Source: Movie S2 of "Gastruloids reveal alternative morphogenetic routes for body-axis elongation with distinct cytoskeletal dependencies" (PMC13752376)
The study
The authors make gastruloids, aggregates of mouse embryonic stem cells used as a model of posterior body-axis formation. They grow them free-floating or on glass coated with extracellular matrix proteins, and compare their shape, cell behaviour and response to cytoskeletal inhibitors.

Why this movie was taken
It is the live-imaging description of an untreated gastruloid on laminin, from day 4 to day 5 of culture. Aggregates receive a pulse of CHIR99021 and are plated on laminin on day 2; no inhibitor is listed for this movie. All cells carry GPI-GFP, which labels the plasma membrane (shown in grey). Left panel: whole gastruloid and surroundings. Right panel: enlargement of the yellow box. The printed clock runs from 3 to 848 min over 265 frames, about 3.2 min apart (the general methods state 5 min steps for 12 h). Confocal imaging. Scale bar 500 µm, left panel.

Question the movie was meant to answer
How do the outline of the gastruloid and the behaviour of its cells, at the edge and around it, change over this period on laminin?

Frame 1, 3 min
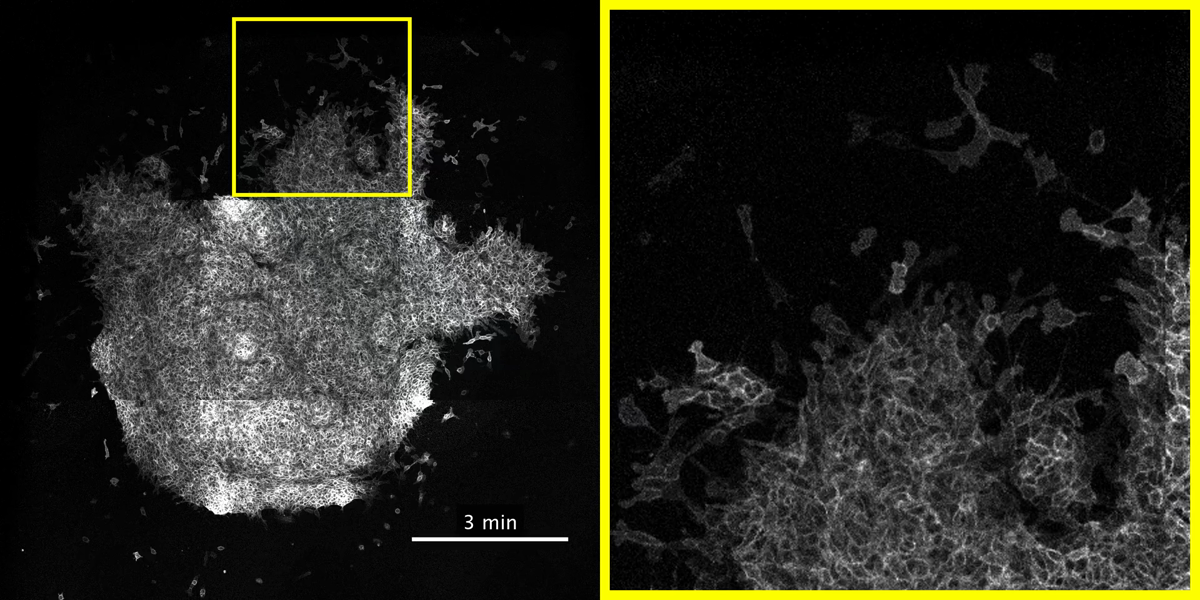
The gastruloid is a body of mouse embryonic stem cell descendants whose Wnt pathway was activated by the CHIR pulse. In free-floating gastruloids, this pulse promotes mesoderm-like and posterior fates, and the aggregate usually breaks symmetry and extends along one axis. Here the cells also have laminin beneath them, which they can grip, probably through integrins, and pull on with actin-driven protrusions. Cohesion between cells therefore competes with adhesion to the substrate, and the movie asks how that balance shapes the outline and whether edge cells stay or leave. GPI-GFP shows membranes only, so fate cannot be read.

By day 4 the gastruloid has already spread widely, to more than a millimetre across, and its outline is uneven. Several broad lobes extend from one half, while the opposite margin is rounder and smoother. Inside, cells are packed into a continuous membrane mesh. At the enlarged edge, cells become elongated and point outward, some joined to neighbours by thin processes, and gaps open between lobes. Beyond them lie isolated spindle-shaped or branched cells and small clusters, suggesting that cells have already detached, perhaps by an EMT-like change, though one frame cannot show their movement. The straight-edged brightness steps are image-tile seams, not tissue boundaries.

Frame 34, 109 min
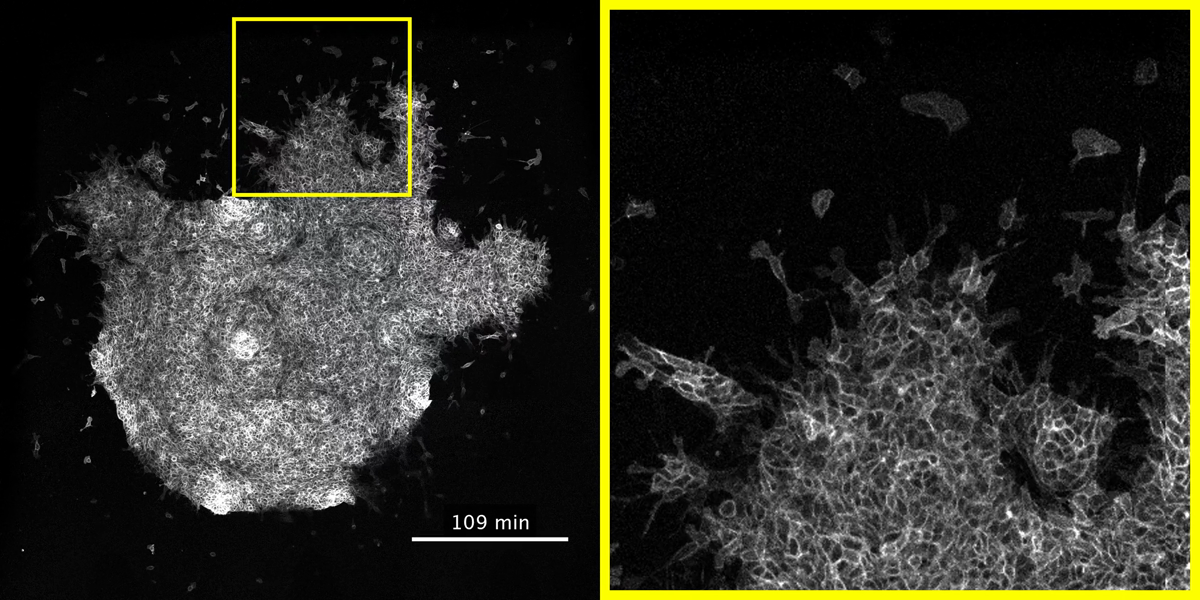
The enlarged lobe is growing outward as a sheet. Its front advances about 40 µm in these 106 minutes, and cells well behind it drift the same way at roughly 12-15 µm/h, so tissue is moving into the lobe from the body as well as crawling at its rim. Its tip does not narrow as it goes. Traction on laminin by edge cells, passed back through cell junctions, probably contributes.

Smaller groups pull together meanwhile. Beside the lobe, a loose, branched group becomes a slender multicellular strand by about 38 min. In the bay, the small cluster becomes a rounder, sharply meshed island with thin processes. Cadherin adhesion and actomyosin tension probably drive this, though a small focus change could also sharpen the membranes.

Single cells are much faster, switching between spindle, branched and broad shapes within 15 to 20 minutes. One free cell just ahead of the tip is reached by the sheet and joins it by about 48 min, so the edge can gain cells. The smooth opposite margin barely moves apart from a dimmed stretch on one flank.

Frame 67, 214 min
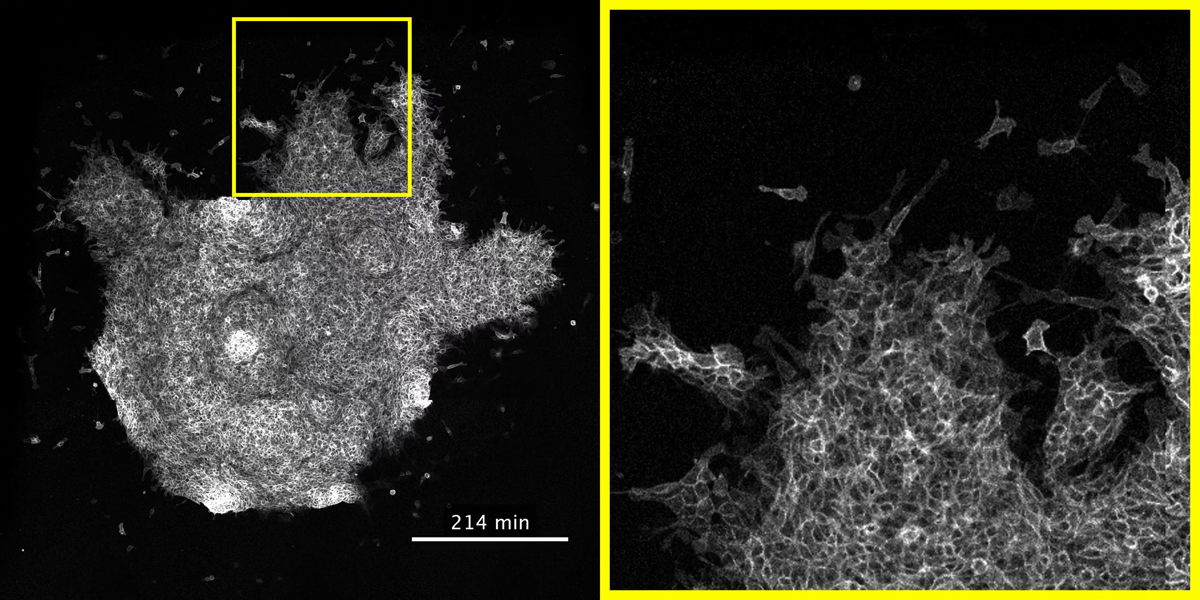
The enlarged lobe keeps advancing, but more slowly, while its edge exchanges contacts. Its front gains about 25 µm, cells behind it still drift outward at about 10 µm/h, and it draws in along one flank to end as a steeper, blunter column with spindle cells reaching from its tip. The lobe across the bay advances modestly too. Outward traction by edge cells and tension through cell junctions probably act at neighbouring sites.

The island stretches from a round cluster into a tilted oval as the gap beside it opens. A solitary cell, probably one already in the bay, reaches the island's outer end by about 144 min, stays there for roughly 50 minutes, and is held by only a thin process at 214 min. Such contact suggests weak or short-lived adhesion. Elongated cells now also span the bay.

Near the gastruloid's centre, a bright rounded mound enlarges by about a third in area, possibly from cells piling up, although focus could contribute. The smooth opposite margin still scarcely moves.

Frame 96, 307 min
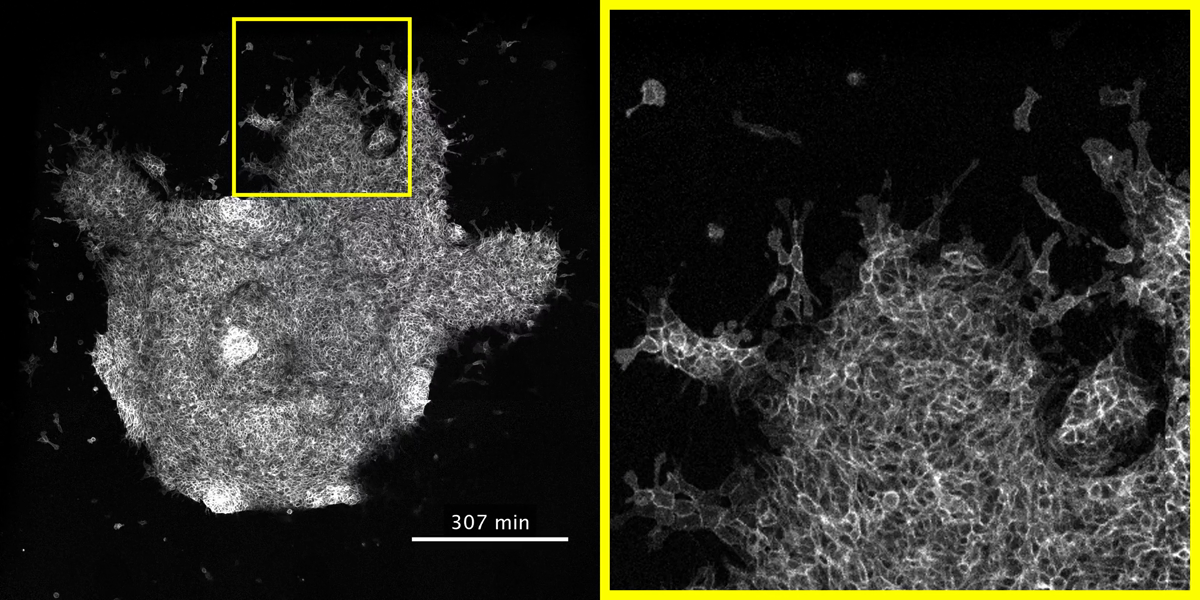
The enlarged lobe broadens while its tip advances only about 15 µm: its flank fills in toward the bay, turning the steep column of 214 min into a wide dome. Edge cells there probably crawl on laminin while keeping their junctions, so the sheet widens without scattering.

Cells are also dividing. In the island, a cell rounds up at about 237 min and becomes two daughters by 253 min, which stay in the cluster. In the lobe beside the bay, another round cell splits by 272 min.

Elongated cells reach between the two lobes from about 246 min, and although individual bridges change every 15 minutes or so, by 307 min several connected cells nearly span the bay's mouth. The island within contracts to a compact teardrop, leaving a gap around it. Strong internal cohesion probably keeps it from merging, though different adhesion properties could too.

The solitary cell leaves the island by 230 min, becomes knobbly at 275 min and shrinks to a bright body by 281 min. The lobe's flank then reaches it, and it fades among those cells by 307 min. Blebbing and condensation suggest death, followed by engulfment or covering. The smooth margin stays put.

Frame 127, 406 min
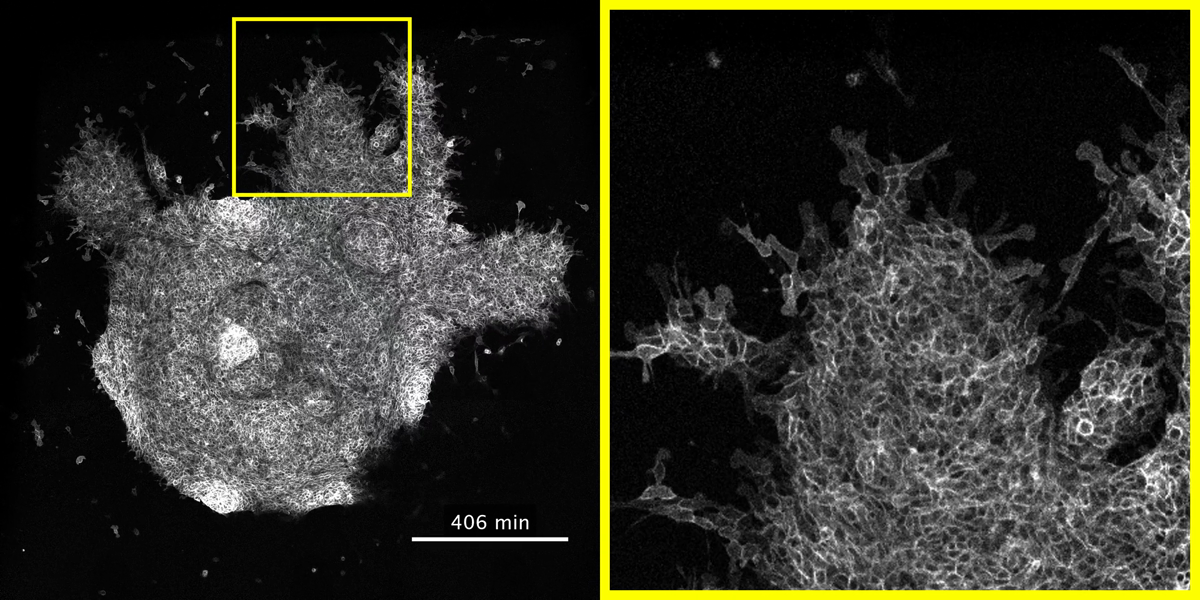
The bay reopens because the cell bridge across its mouth does not hold, so the closure described at 307 min was temporary. The dome still sends a thick multicellular arm toward the neighbouring lobe at 323-339 min, but it thins by 355 min and is gone by 374 min; by 390 min only a spindle cell or two hang in the mouth from the opposite lobe. Edge cells probably pulled back under junctional tension, though some may simply have crawled away.

The lobe now reaches outward instead of sideways. From about 374 min its tip sharpens, and by 406 min a branched group of cells with broad ends leads, still joined to the sheet behind, which suggests traction on laminin with junctions retained.

The island turns from ragged, with pointed processes, into a smoother oval of rounder cells and stays separate, supporting strong internal cohesion. One cell at its rim is large, round and sharply outlined, perhaps entering mitosis, but no division is seen. The smooth margin remains still.

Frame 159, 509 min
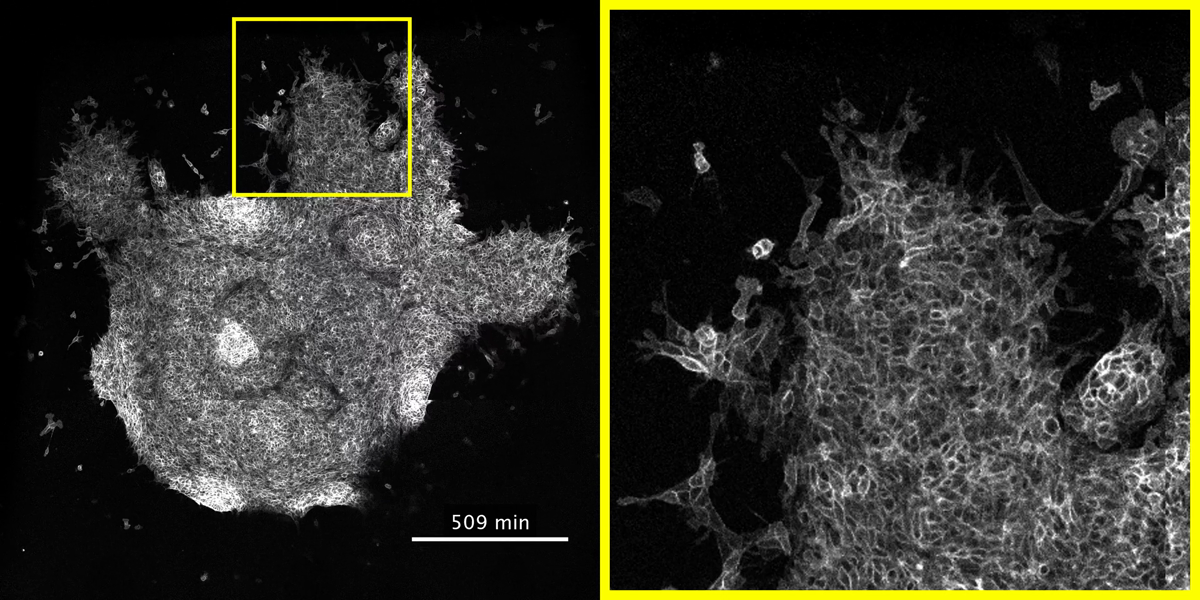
The lobe gains more ground here than in any earlier interval, so the probing of its edge cells does lead to advance. The branched leading group seen at 406 min changes shape repeatedly, but the cell mesh fills in behind it and the sheet's front moves out by about 40-55 µm. Cells near the front drift faster than those deeper in the lobe (about 18 against 12 µm/h), so the lobe is being stretched lengthwise as well as fed from the body.

On the flank away from the bay, the multicellular strand contracts into a tighter cluster, and two cells leave the chain that joined it to the lobe: one by 458 min, and another that lets go of the lobe's flank at about 467 min and is free by 477 min. Both become compact and bright. The nearer one looks partitioned by 509 min; recent division or rounding after detachment could explain it.

A cell inside the lobe rounds up from about 442 min and divides by 461 min; its two daughters draw apart and rejoin the mesh within about 10 minutes. The island, ragged at mid-interval, recompacts without fusing, and an elongated cell again nearly spans the bay mouth. The smooth margin stays still.

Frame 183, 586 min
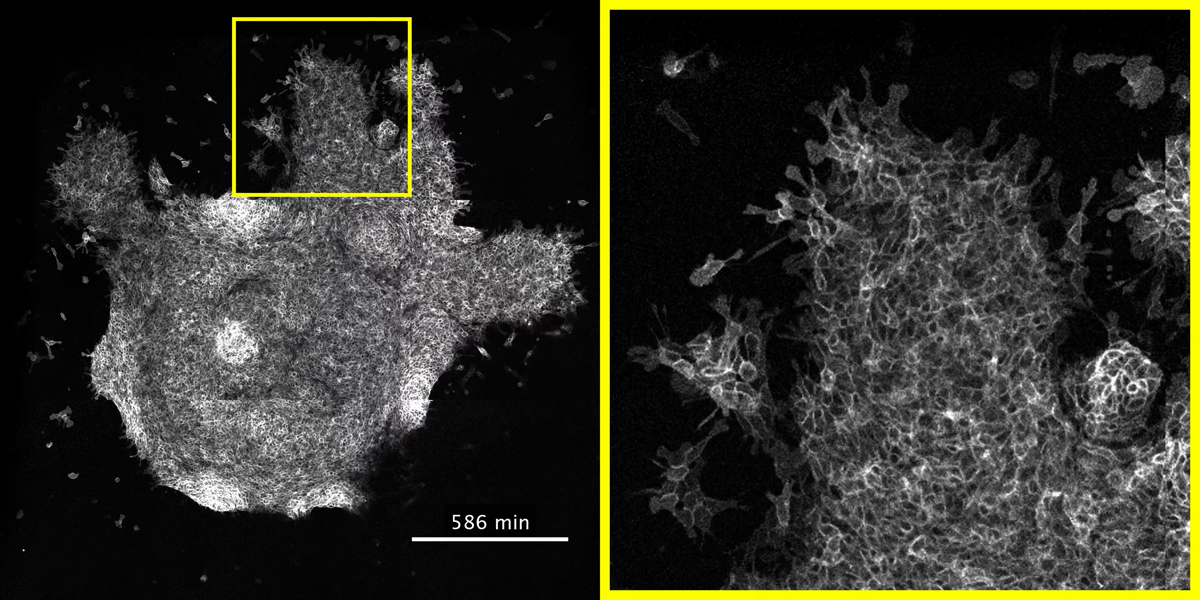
Cells outside the gastruloid can rejoin it, so the exchange at its edge runs both ways. The compact body nearest the lobe touches its flank by 522 min, appears as a doublet at 534 min, then spreads into branched cells that lie within the marginal tuft by 586 min. The other free body also puts out processes. Both are therefore alive, and post-mitotic rounding or temporary loss of grip fits best. In the other direction, a cell at the tip of the flank cluster stretches a process toward the tuft, thins its attachment and pulls free by about 576 min.

The flank cluster becomes a wider, multicellular patch while the flat cells linking it to the lobe thin out. Below it, a star-shaped group now stands apart, its cells still joined, so detachment can be collective.

The lobe advances another 25-30 µm, with cells near its front moving at over 20 µm/h, and its narrow tip fills in at the shoulder behind club-ended protrusions, probably as followers stay coupled to crawling leaders. The bay bridge fails again, and the island rounds up without fusing, probably under internal tension. The smooth margin remains still.

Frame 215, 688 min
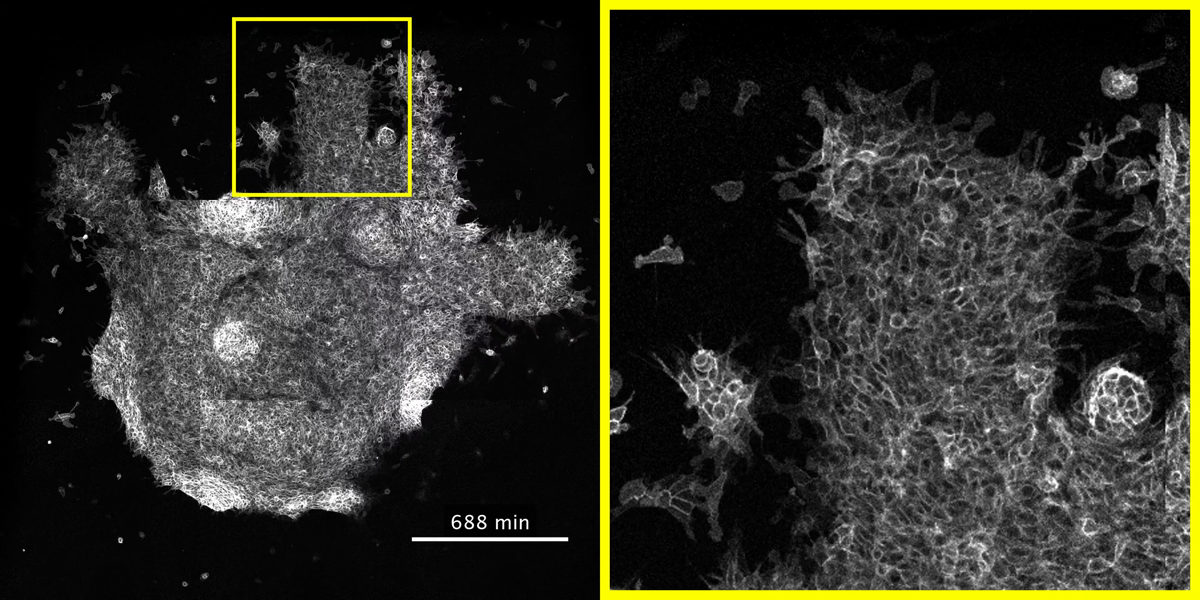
The lobe is reaching the end of its advance. Its tip gains only about 15 µm, peaking near 640 min, while cells at the shoulder catch up with it, so the narrow tip seen at 586 min becomes a broad, nearly square end by 688 min. From about 640 min, cells close to the front slow to 5-8 µm/h although those 150 µm or more behind still move outward at about 13 µm/h, so tissue is crowding toward a stalled edge. Weaker traction or stronger junctional restraint at the front could explain this. At its outer corner, cells stretch away at 602-621 min but are largely back in the tuft by 637 min, so reaching out need not end in escape.

The flank patch holds its fan shape until 672 min, then contracts into a compact cluster of rounded cells with fine spikes, possibly retraction fibres. This fast step suggests that actomyosin tension outpaced its grip. The star-shaped group stays spread, its cells still joined.

In the bay, bridges form and break. The island becomes a rounder, coarser-meshed ball and still does not fuse, though focus could contribute. A cell inside the lobe rounds up by 614 min and appears to divide at about 624-630 min, its two daughters moving apart along the lobe. The smooth margin stays still.

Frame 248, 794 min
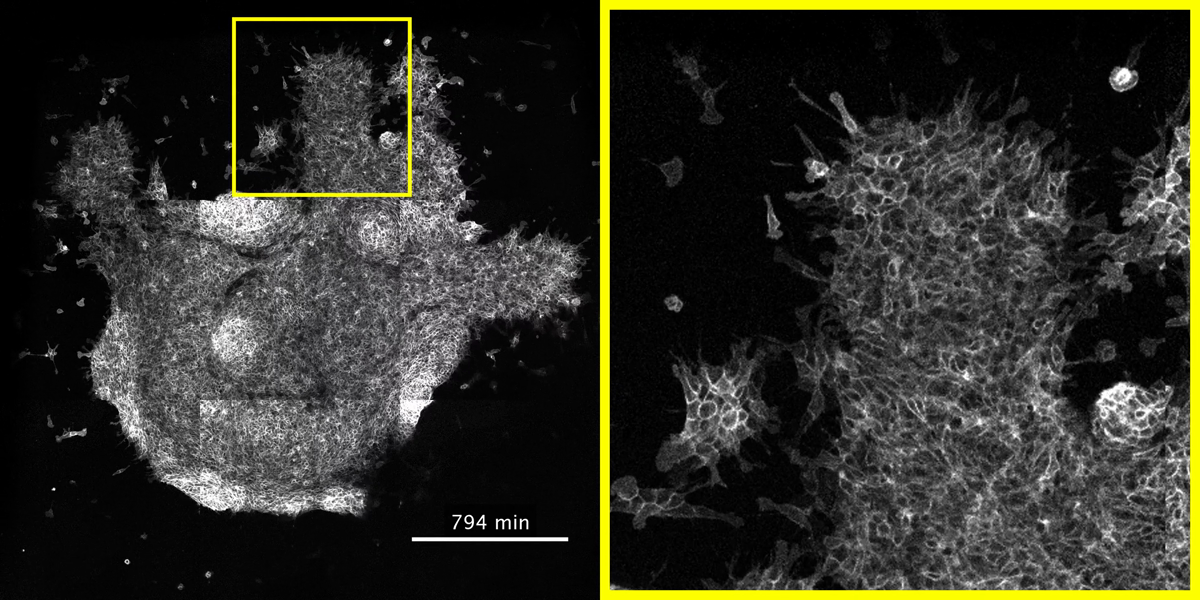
The flank cluster regains its grip on laminin: the contraction reported at 688 min reverses as its rounded cells elongate by 723 min and spread into a polygon with drawn-in sides by 778 min, suggesting anchored corners under internal tension. Flat cells from the lobe's flank now reach across to it. The star-shaped group thins into a strand.

The lobe has stopped lengthening. Its square front becomes a dome as its corners draw in, though spindle cells still probe ahead, while cells deeper inside keep drifting outward at about 10-13 µm/h, twice the speed of those near the front, and so are probably crowding together or sliding past one another. The side lobes stall too and narrow somewhat at the base, so junctional tension may now balance or exceed spreading.

Bridges cross the bay until 778 min, then mostly withdraw by 794 min. The island now abuts the rim but keeps a distinct boundary, so contact is not fusion. The free body beyond the bay mouth shrinks without spreading, perhaps dying.

Behind the lobes, one rounded mound becomes sharper and the central one, which had been growing since the start, enlarges only slightly, possibly from cells piling up, although focus could contribute. The smooth margin stays still.

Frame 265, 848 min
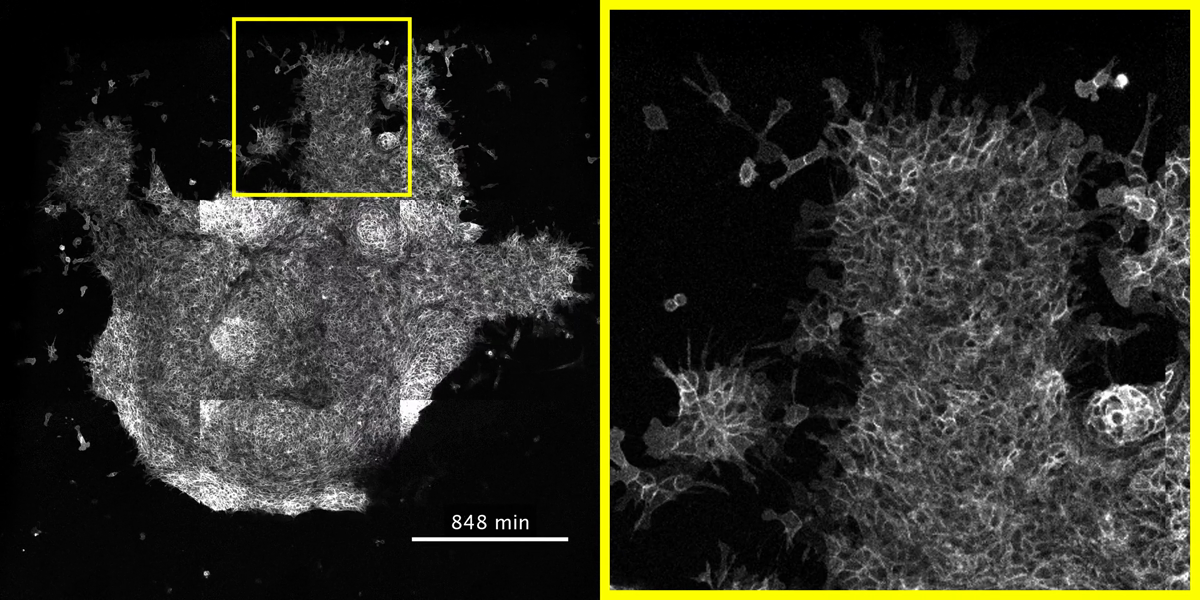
The gastruloid ends the movie still in exchange with its surroundings. The lobe's dome flattens back into a nearly square front without net advance, and drift of the cells inside it slows to about 4-10 µm/h. By 848 min a row of slender, club-ended protrusions fringes it while the mesh behind stays continuous, probably because cells crawl on laminin but junctions hold them back. Spindle cells at its outer corner form loose, changing chains.

The flank cluster spreads from a tense polygon into a thinner fan with broad feet and long spikes, extending its regained grip. Nearby, a free cell that had drawn in its processes becomes a smooth sphere by 813 min, elongates at 838 min and is two equal round cells by 845 min, so it has divided without contact with the sheet.

Beyond the bay mouth, a dim round cell in contact with the shrinking bright body becomes distinct at 822 min. By 829 min a dim doublet lies apart from the body, probably that cell's daughters, and by 842 min it has spread as two joined cells; only the bright part still looks possibly dying.

Bay bridges stay transient, and the island, now coarse-meshed with a prominent inner ring, remains distinct. The smooth margin stays still: the gastruloid has several lobes rather than a single axis.

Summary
The gastruloid behaves as a cohesive sheet that flows out into lobes on laminin. At 3 min it was already lobed, with isolated cells around it. The enlarged lobe's front then advanced by about 200 µm, at close to 20 µm/h, until roughly 640 min, and stalled. Cells far behind its edge also moved outward at about 12 µm/h while the body and the smooth opposite margin hardly moved, so the lobe was fed with tissue from the body. It advanced faster near the front than deeper in from about 406 to 586 min, then the front slowed and cells crowded behind it. The flank away from the bay drew in by about 100 µm, changing a broad dome (3 min) into a near-parallel-sided column (688 min) with a square, fringed front (848 min). The two side lobes each extended by about 100 µm and stalled at a similar time, and a central mound grew about fourfold in area, mostly before 406 min.

Around the lobe, bridges across the bay formed and failed repeatedly. Cells left (458-477 and 576 min), rejoined or were overtaken (by 48 min; 522-586 min), divided (253, 272, 461, about 627 and 845 min) and one probably died and was covered by the sheet (275-307 min). The flank cluster contracted by 688 min and respread by 848 min. The island became a compact ball without fusing. Fast, reversible contacts thus accompanied slow, directed tissue flow.

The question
The outline becomes more deeply lobed, as one side grows longer, narrower projections while the other stays rounded (3, 214, 509 and 848 min). Edge cells extend and withdraw protrusions, mostly keeping their junctions, and the sheet follows. Surrounding cells migrate, change shape, cluster, divide and exchange with the edge in both directions. The movie answers the descriptive question clearly for this gastruloid, but only partly explains it. Some detachments are seen directly, but most isolated cells are present from the start, so their origin and any net loss remain uncertain. One aggregate with a membrane marker cannot show cell fate, EMT, forces or whether laminin is the cause. In the authors' companion movie the single laminin example is likewise lobed with many cells around it, while the fibronectin one stays rounded and the collagen ones compact, which fits a substrate effect but needs replicates.

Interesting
First, the lobe narrows while it lengthens, yet its area nearly triples by 640 min, so narrowing alone cannot explain it: tissue also flows in from the body, and divisions may add some. Free-floating gastruloids elongate in a way consistent with convergent extension driven by crawling and differential adhesion, and Rho kinase inhibition blocks it [PMC10866519]. Whether cells intercalate here, or leaders draw out a sheet whose flank retracts, is unknown. Tracking cells with a sparse nuclear label, then inhibiting ROCK or planar cell polarity signalling, could separate these.

Second, the island stays distinct despite touching the lobe's rim, and compacts into a coarse mesh with an inner ring (848 min). It may have a different adhesion type or be becoming epithelial around a lumen. I am confident it stays separate, but not about a lumen: the ring could be a rounded cell or an effect of focus. Z-stacks with E-/N-cadherin, ZO-1 and podocalyxin staining would help.

Third, the flank cluster contracts within about 16 min (672-688 min) and then respreads over more than an hour. A contractile pulse may have outrun adhesion. The reversal is clear, its cause a guess. Myosin and paxillin reporters with traction force microscopy could show which changes first.

